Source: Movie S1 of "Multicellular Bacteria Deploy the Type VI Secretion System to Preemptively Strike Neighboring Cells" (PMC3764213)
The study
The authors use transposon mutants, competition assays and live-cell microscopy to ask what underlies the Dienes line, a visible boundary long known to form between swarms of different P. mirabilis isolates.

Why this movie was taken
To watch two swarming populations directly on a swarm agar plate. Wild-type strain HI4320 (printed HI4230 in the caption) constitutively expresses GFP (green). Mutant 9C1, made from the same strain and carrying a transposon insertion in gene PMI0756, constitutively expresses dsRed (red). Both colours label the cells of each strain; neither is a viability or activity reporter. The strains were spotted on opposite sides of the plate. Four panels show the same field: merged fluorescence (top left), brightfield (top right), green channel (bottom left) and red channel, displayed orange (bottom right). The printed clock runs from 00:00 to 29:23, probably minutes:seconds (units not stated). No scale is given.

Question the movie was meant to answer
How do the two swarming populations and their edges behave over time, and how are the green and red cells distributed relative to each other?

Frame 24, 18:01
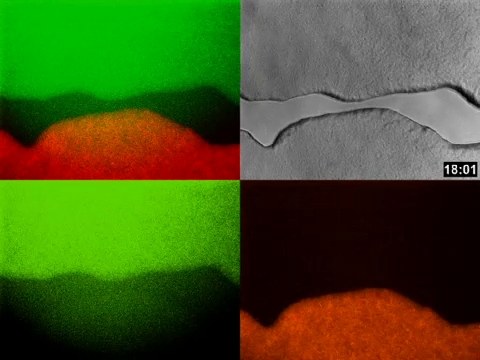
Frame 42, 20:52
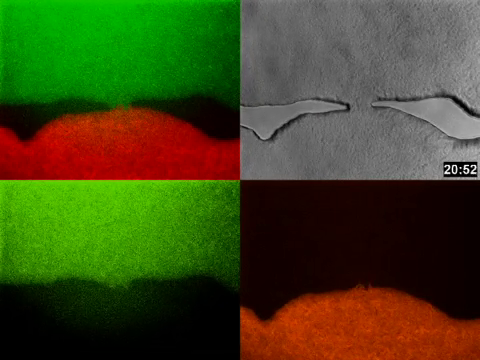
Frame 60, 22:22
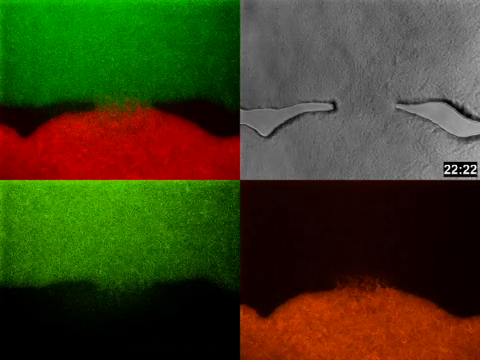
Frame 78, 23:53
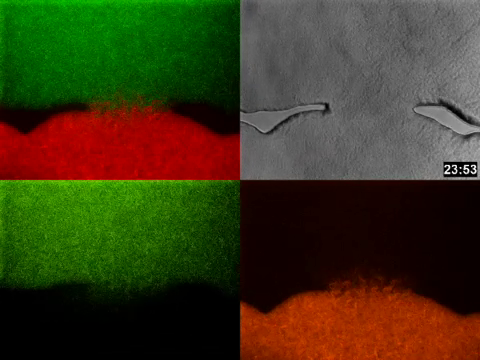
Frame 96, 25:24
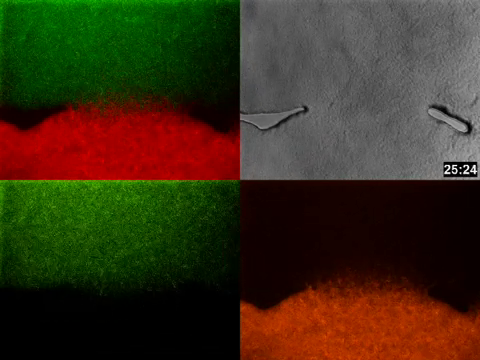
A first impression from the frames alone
After the first fusion, facing rims lie very close for minutes and hardly advance; gaps close mainly from their ends. Frames: before contact both fronts cross agar steadily. After the films join, the narrow channel keeps nearly the same width from about 20:42 to 24:23 while its blunt, dark-tipped end retracts slowly. The pocket on the other side also shortens more than it narrows. The wider gap's end retreats faster than the narrow channel's end for the first few minutes, although less distance has to be bridged in the narrow channel. Simple capillary zipping, or two fronts still migrating, would lead one to expect the narrow slot to close first. Inference: the rims may be pinned on drier agar, the joined film may have lost pressure as fluid drained into the bridge, the swarms may be entering consolidation, or the neighbour may locally suppress advance. The fast retreat of one end and the near-stall of the sides suggest two separate mechanisms.

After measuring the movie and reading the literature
Swarm gap edges keep advancing after first contact
After two Proteus swarms first touched in this one movie, the edges still facing each other did not stall: on the right their pre-contact speeds largely predict when the gap seals, while the left-hand gap sealed 0.7 to 2.7 minutes late because its edges slowed, for a reason that was not tested.

What could not be tested comes first: no same-strain merge of useful length, no isolated front in view, one plate. The cause of any slowing is therefore open.

The question was whether, once two Proteus swarms join, their remaining free edges stall while gaps are sealed from the ends by a separate process. Tracking says they do not stall.

The movie changes its time step near contact, from one frame a minute to one every five seconds. Frame by frame, every edge seems to brake sharply; on the printed clock it does not. In 4 of 4 positions along the narrow left channel, width fell from 12-15 px to 3-5 px within the stated window.

A smaller slowing is real. The left channel closed at 3.6 px/min just before contact and 2.9 to 2.4 afterwards. Near the contact point on the right the drop was from 4.8 to 3.0. The wide right gap stayed near 5 throughout.

The gap ends do outrun the rims, and the right end outruns the left for some minutes. On the right this needs no second mechanism. From x=85 rightwards, 23 of 28 positions sealed within 0.5 min of the time predicted from pre-contact closing rates, and the right tip's mean speed matched its prediction (12.6 px/min). On the left, 15 of 15 positions were late, by 0.7-2.7 min, in the pocket as well as the slot. Edges meeting progressively along a tapering gap look like a retracting end.

Was fusion the trigger of the slowing? At matched widths closing was about the same or faster after fusion, so probably not, although one wild-type fit shows a small drop. Was nearness? The 9C1 edge moved 1.99 px/min at gaps of 45-70 px and about 0.7 below 10 px, a relation that holds within positions. But for wild type it is not significant, each front slowed in only 3 of 5 segments, and the wide right gap still closed at 4.8 px/min when 7 px wide. In Movie S4, 5 of 5 positions closed more slowly later on, with no reference gap. Lobe flattening, patchy agar, depletion and inhibition all remain possible.

Slowing between neighbouring fronts is already described in other bacteria. The source paper pictures open gaps, some at 4 h, but the passages read do not measure closure.

Verdict: the stall is largely a time-sampling illusion; closure is mostly geometry on the right; the left delay is modest and unexplained.

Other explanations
1. Uneven time sampling. For: interval drops 12-fold near contact; the kink goes on the clock axis. Against: 30-40% slowing of the left channel survives the clock. About 90% as source of the impression of stall.

2. Fusion drains the joined film. For: closing drops across contact in the left channel (3.62 to 2.87) and near-contact right (4.75 to 2.99). Against: the wide right gap does not slow, and matched-width rates do not drop. About 15% as main cause.

3. Consolidation. Against: wide right gap keeps 4.8-5.5 px/min to 26.5 min. For: the left pocket slows gradually while 12-28 px wide. About 5-10%.

4. Pinning or patchy agar on the left. For: late sealing in 15 of 15 left positions, wide pocket included, and not on the right. Against: rims never stop; moisture not measured. About 25%.

5. Lobe flattening (bulges slow, bays fill). For: slow rims lie at leading lobes; bays keep speed even when close. Against: curvature coefficients are small and some CIs reach zero. About 35%.

6. Shared depletion or local inhibition. For: 9C1 speed falls with gap width, before contact. Against: 2 of 5 segments per front do not slow; no chemical data. About 30%.

7. Capillary zipping of the last few px. For: rims vanish at 2-3 px width, by median 0.9-1.35 min sooner than linear extrapolation to zero. Against: near optical resolution; the tracker stops at 2 px. Local at most.

Rivals 2-7 overlap, so figures need not sum to 100%.

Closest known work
Nearest: PMC10978900 (opened, passages). It reports reduced-density borders between clonal swimming colonies and summarises earlier swarm work in which motility slows until front propagation ceases between identical colonies. Same: facing fronts slowing before contact. Differs: here fronts still meet and fuse, over tens of px and minutes, in two strains. The earlier swarm papers were not opened. Left as new: only the per-position rim and gap-end measurements for one P. mirabilis merge.

PMC6491038 (opened, passages): swarm fronts advance at constant speed, shaped by capillarity; no merging in the passages read.
PMC4616241 (opened, passages): surface tension restrains B. subtilis expansion and tendrils merge at their base; one colony, another species.
PMC4613199 (opened, passages): flow at a B. subtilis swarm edge; no merging in the passages read.
PMC6682164 (opened, passages): P. mirabilis Ids recognition by contact; gap closure not addressed in the passages read.
PMC10540625 (abstract opening only): P. aeruginosa swarms repelled by S. aureus colonies; between species.

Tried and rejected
First rim tracker mis-tracked some positions (x=70) and was replaced by a path-constrained one checked by overlay. Threshold gap mask too noisy. First regression crashed and was rerun. The pooled wild-type width slope (0.36, CI 0.19-0.55) did not survive position fixed effects. S4 after 11 min was discarded. Stage drift was not separately measured; gap width does not depend on it, single-rim speeds do. Searches found no paper on swarm-front gap closure. A claim that only the narrow slot was late was dropped: the left pocket is late too.

